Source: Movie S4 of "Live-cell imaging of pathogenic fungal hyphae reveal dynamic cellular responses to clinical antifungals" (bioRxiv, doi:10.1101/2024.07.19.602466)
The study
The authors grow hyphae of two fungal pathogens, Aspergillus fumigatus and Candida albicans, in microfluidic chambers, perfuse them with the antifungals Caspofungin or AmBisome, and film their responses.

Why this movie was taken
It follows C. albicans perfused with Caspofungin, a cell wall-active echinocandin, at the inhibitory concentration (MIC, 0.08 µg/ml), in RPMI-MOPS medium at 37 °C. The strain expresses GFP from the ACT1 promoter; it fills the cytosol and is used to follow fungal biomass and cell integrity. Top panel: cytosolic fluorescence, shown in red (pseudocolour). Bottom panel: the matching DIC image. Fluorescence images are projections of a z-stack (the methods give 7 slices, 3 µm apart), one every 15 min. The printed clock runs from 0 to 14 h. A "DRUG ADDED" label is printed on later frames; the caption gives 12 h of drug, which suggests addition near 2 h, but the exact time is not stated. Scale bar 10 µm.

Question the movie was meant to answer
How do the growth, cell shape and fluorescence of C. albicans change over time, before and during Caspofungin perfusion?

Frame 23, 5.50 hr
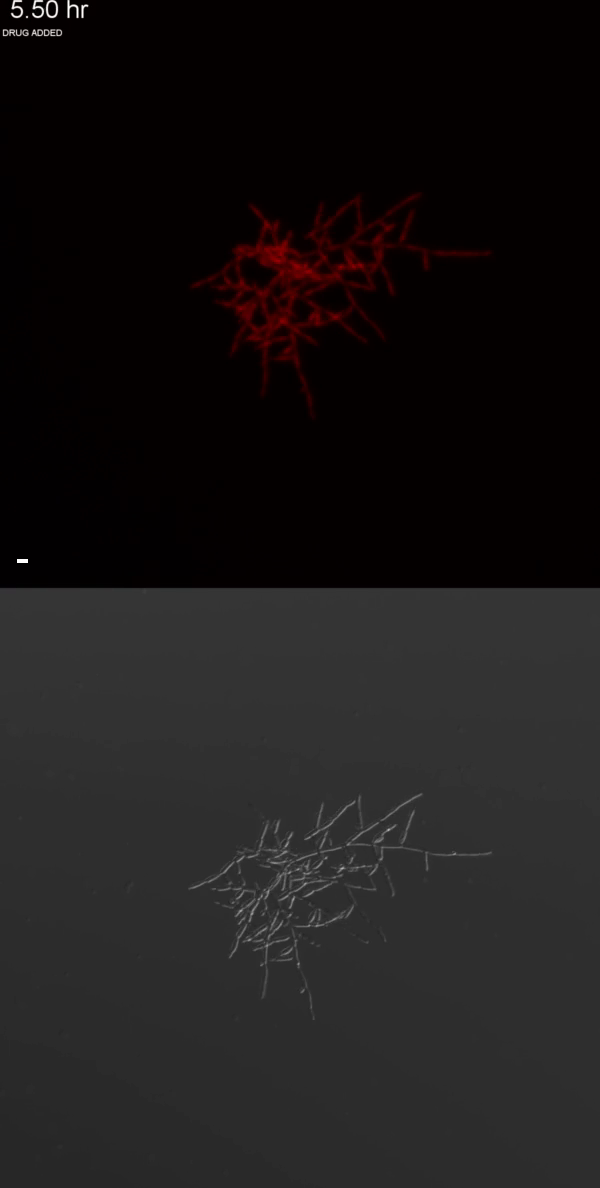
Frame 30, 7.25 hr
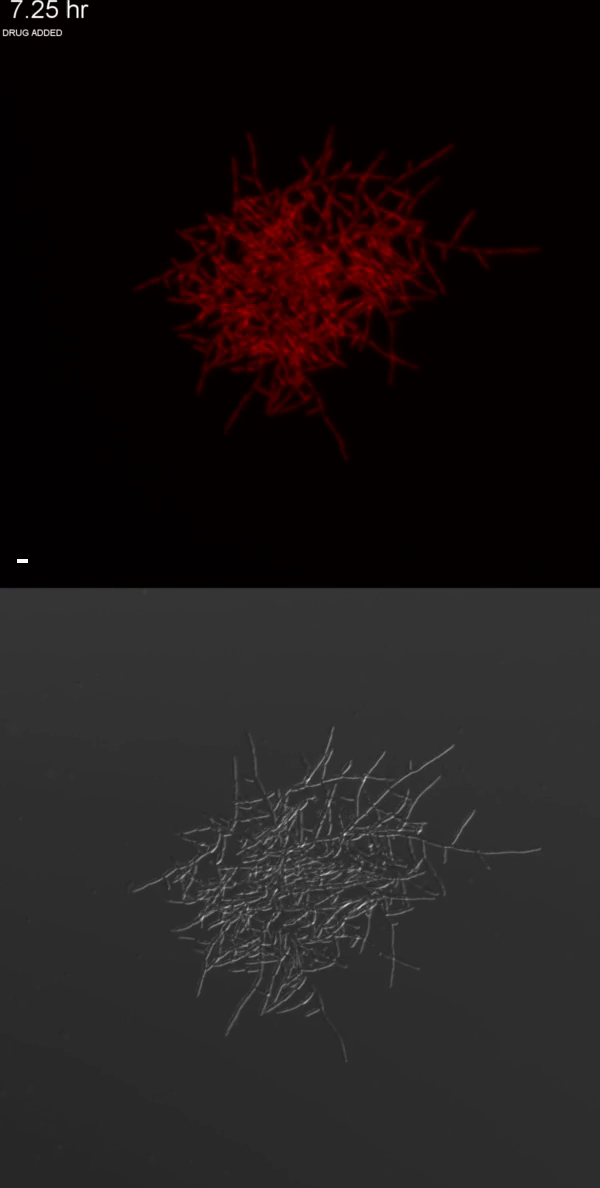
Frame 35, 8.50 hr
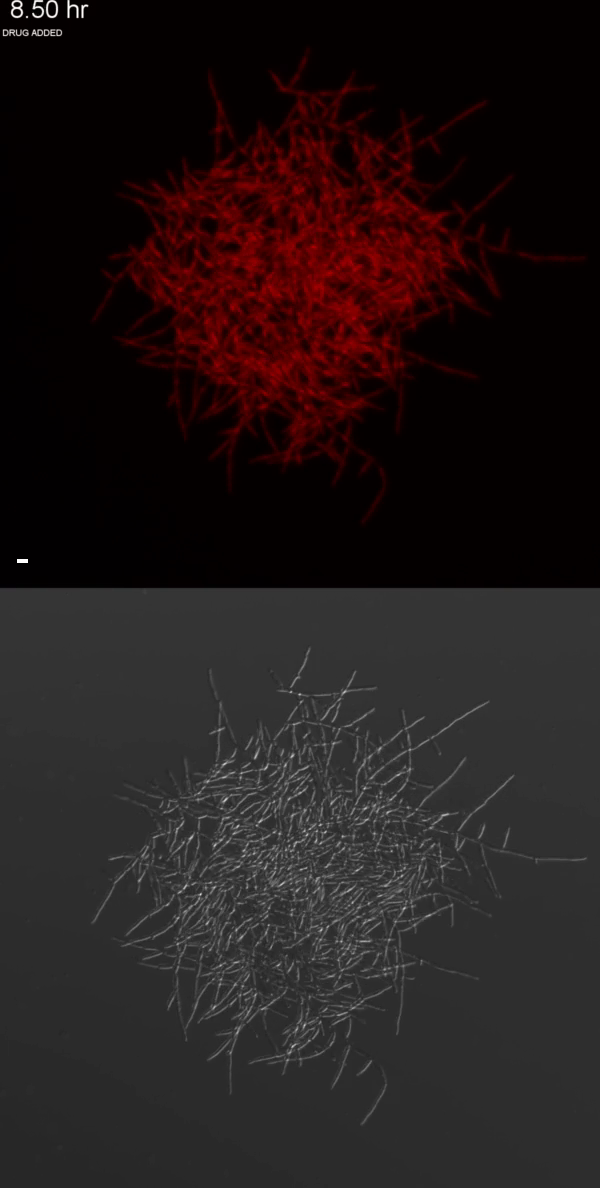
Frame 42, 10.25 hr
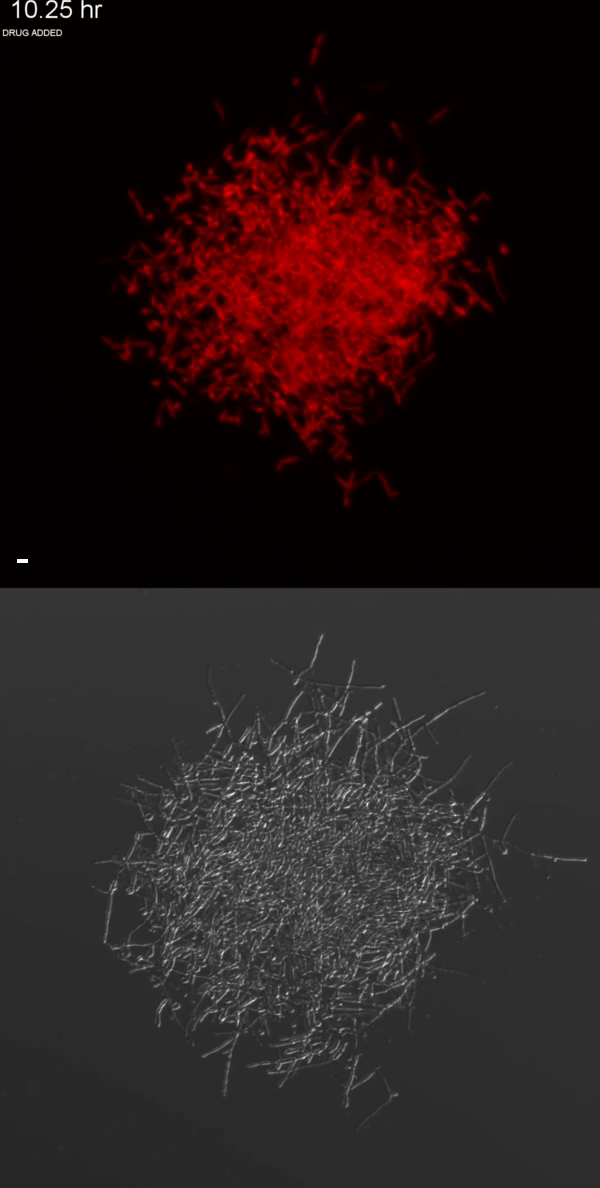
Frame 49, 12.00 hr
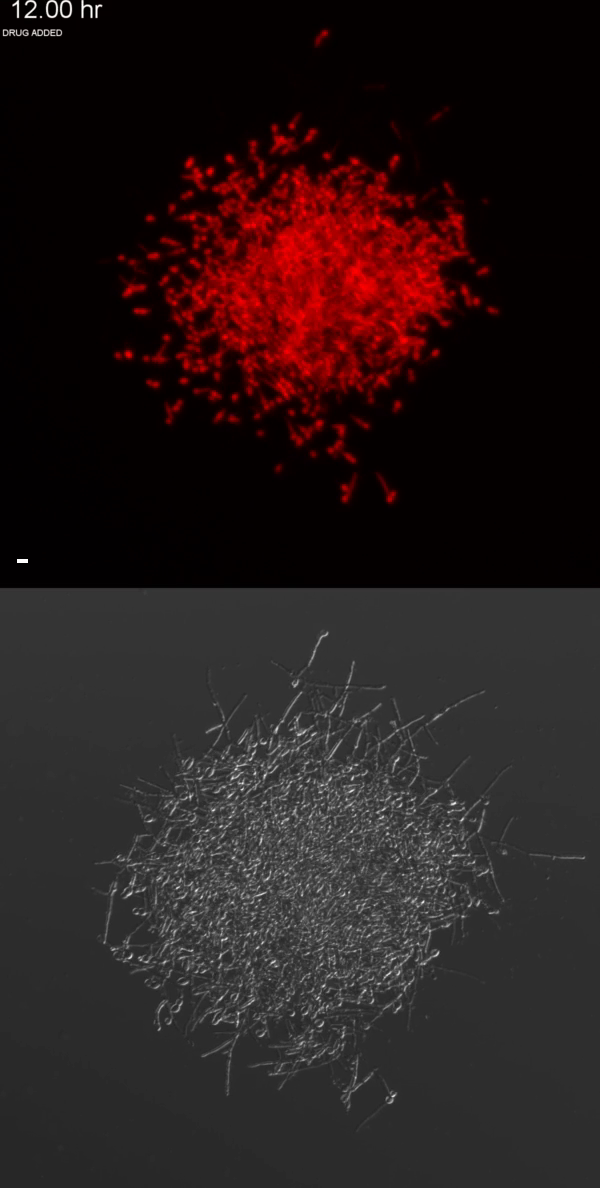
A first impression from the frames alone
Hyphae of very different age fail in the same 1-1.5 h window. Seen: outer hyphae, including the original leader and branches founded hours later under drug, stop and begin losing GFP between about 8.75 and 10.25 h, after some 7 h of apparently normal growth. Inference: if each apex failed after accumulating its own wall damage, branches of different age should fail at scattered times. Near synchrony suggests a shared trigger: late effective drug arrival, a change in flow or osmolarity, a colony-size effect, or a common threshold such as exhausted compensation. The cause is not shown, and the movie has no untreated colony.

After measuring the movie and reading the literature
Tips of all ages stop together, burst raggedly
In a Candida colony growing in caspofungin, hyphal tips of very different age keep extending for over six hours and then stop within about 45 minutes of each other, some by bursting at once and others while still intact, with further bursting over the following hours.

A Candida albicans colony under caspofungin grows for about six hours with no slowing: integrated fluorescence doubles every 1.05-1.13 h until about 8 h. The first reader saw hyphae of very different age then fail together. That is partly right.

The stated window is too narrow. Of 57 peripheral endpoints, 26 go dark by 10.25 h, 16 later and 15 not at all. The journal version likewise gives 2.5-4.5 h between first and complete lysis. The onset is abrupt, though: lost compartments rise from 10 or fewer per frame to 23-25 at 9.0-9.25 h, leaving empty walls in DIC.

Age does not predict failure in the nine tips that could be traced. Births range from before filming to 8.25 h, losses from 8.75 to 9.75 h, and the slope is -0.01. This argues against a separate damage clock in each apex, but the set is small and contains only tips that died.

The most closely timed event is the end of extension. Advancing tips fall from 92 to 46, 9, 3 and 0 in successive 15 min frames. In Movie 2 they fall from 52 to 1 in 45 min, while the untreated colony keeps 79-101. I first read this as arrest before lysis, and the test narrows it. In S4, of 90 steps by isolated tips, 44 advance again, 18 go dark at once and 28 are lit but stopped, with about 12% false stops expected. So part of the collapse is lysis itself. In Movie 2, 41 of 63 are lit but stopped and 4 dark, with 21% expected, and some stopped tips swell.

What is untested is cause. I infer an age-independent state shared within a colony, perhaps declining wall-building capacity inherited by new branches. A step in flow or osmolarity fits poorly, because the two colonies fail after different exposures and lysis lasts hours. Gross delivery failure is unlikely, since AmBisome delivered the same way acts within 15 min, but slow caspofungin uptake is not excluded. Crowding alone is contradicted by the denser untreated colony; crowding combined with drug, the authors' suggestion, stays open.

The preprint already reports synchronous lysis within each microcolony, varying between colonies with starting size, and plots 12 colonies. The core observation is therefore in the source. What I did not find in either version is the comparison of tip birth with loss, or a count of tips that stop while intact.

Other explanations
1. Independent damage clock started in each apex: predicts loss at a fixed age. Ages span 1.25 to at least 9.75 h, slope about 0, but n=9 dying tips. About 5%.
2. Late or failed drug delivery: the switch uses 4 PSI for 5 min and AmBisome delivered this way acts in under 15 min (paper); no x or y gradient. The journal version describes a test of effluent efficacy; I did not see its result. Slow caspofungin uptake or adsorption is not excluded. About 10%.
3. Step in flow, osmolarity or stage conditions: no second switch is described, lysis lasts hours, and the treated colonies fail after different exposures. Neighbouring hyphae in Movie 2 swell at about the same clock, which a chamber-level cause would also give. About 3%.
4. Crowding or nutrient limitation alone: the untreated colony keeps extending to far higher cover (0.65 against 0.17). As sole trigger about 7%; size acting together with drug, the authors' proposal, is not tested here.
5. Artefact of focus, bleaching or display: against it, ghosts in DIC and steady focus. Under 2%. The stop detector itself has a 12-21% false-stop rate.

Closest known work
PMC12884456 (opened), the journal version of this preprint, is nearest. Same: en-mass tip lysis starting 4-8.75 h after drug, then budding; its Figure 4 caption and text give 2.5-4.5 h (mean 3.4 h) from first to complete lysis in 12 data sets, which agrees with the long tail and not with a 1-1.5 h window. I read the caption and text, not the plot. It also notes that leading tips and branch sites convert to budding from 07:15-07:45, and states that lysis is followed by the isotropic switch. Left as new: the birth-to-loss comparison in 9 tips, and the count of tips that stop while still lit.
PMC13321839 (opened in part): A. fumigatus; separates fungicidal apical lysis from fungistatic stunting. Different fungus; no colony synchrony in the passages read.
PMC11326927 (abstract opening only): fission yeast glucan synthase Bgs1 takes part in growth polarity; a lead only.
PMC12802179 (abstract opening only): C. glabrata dies biphasically under micafungin; yeast, not hyphae.

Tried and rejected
Fixed-age clock (rejected, a check, n=9). Spatial front across the field (no x or y gradient). My own stronger reading, that most tips stop before they lyse: not upheld for S4 by the isolated-tip test (28 lit-stopped against 18 direct losses, with a 12% false-stop rate). The earlier '40 of 46 still lit' count includes crowded sites and is not relied on. Neighbouring hyphae in Movie 2 as a chamber-level test: inconclusive. Common fold-growth threshold: comparison weak because imaging and cropping differ. Manual windows that picked up crossing hyphae (R5, R6, T1) were not used.

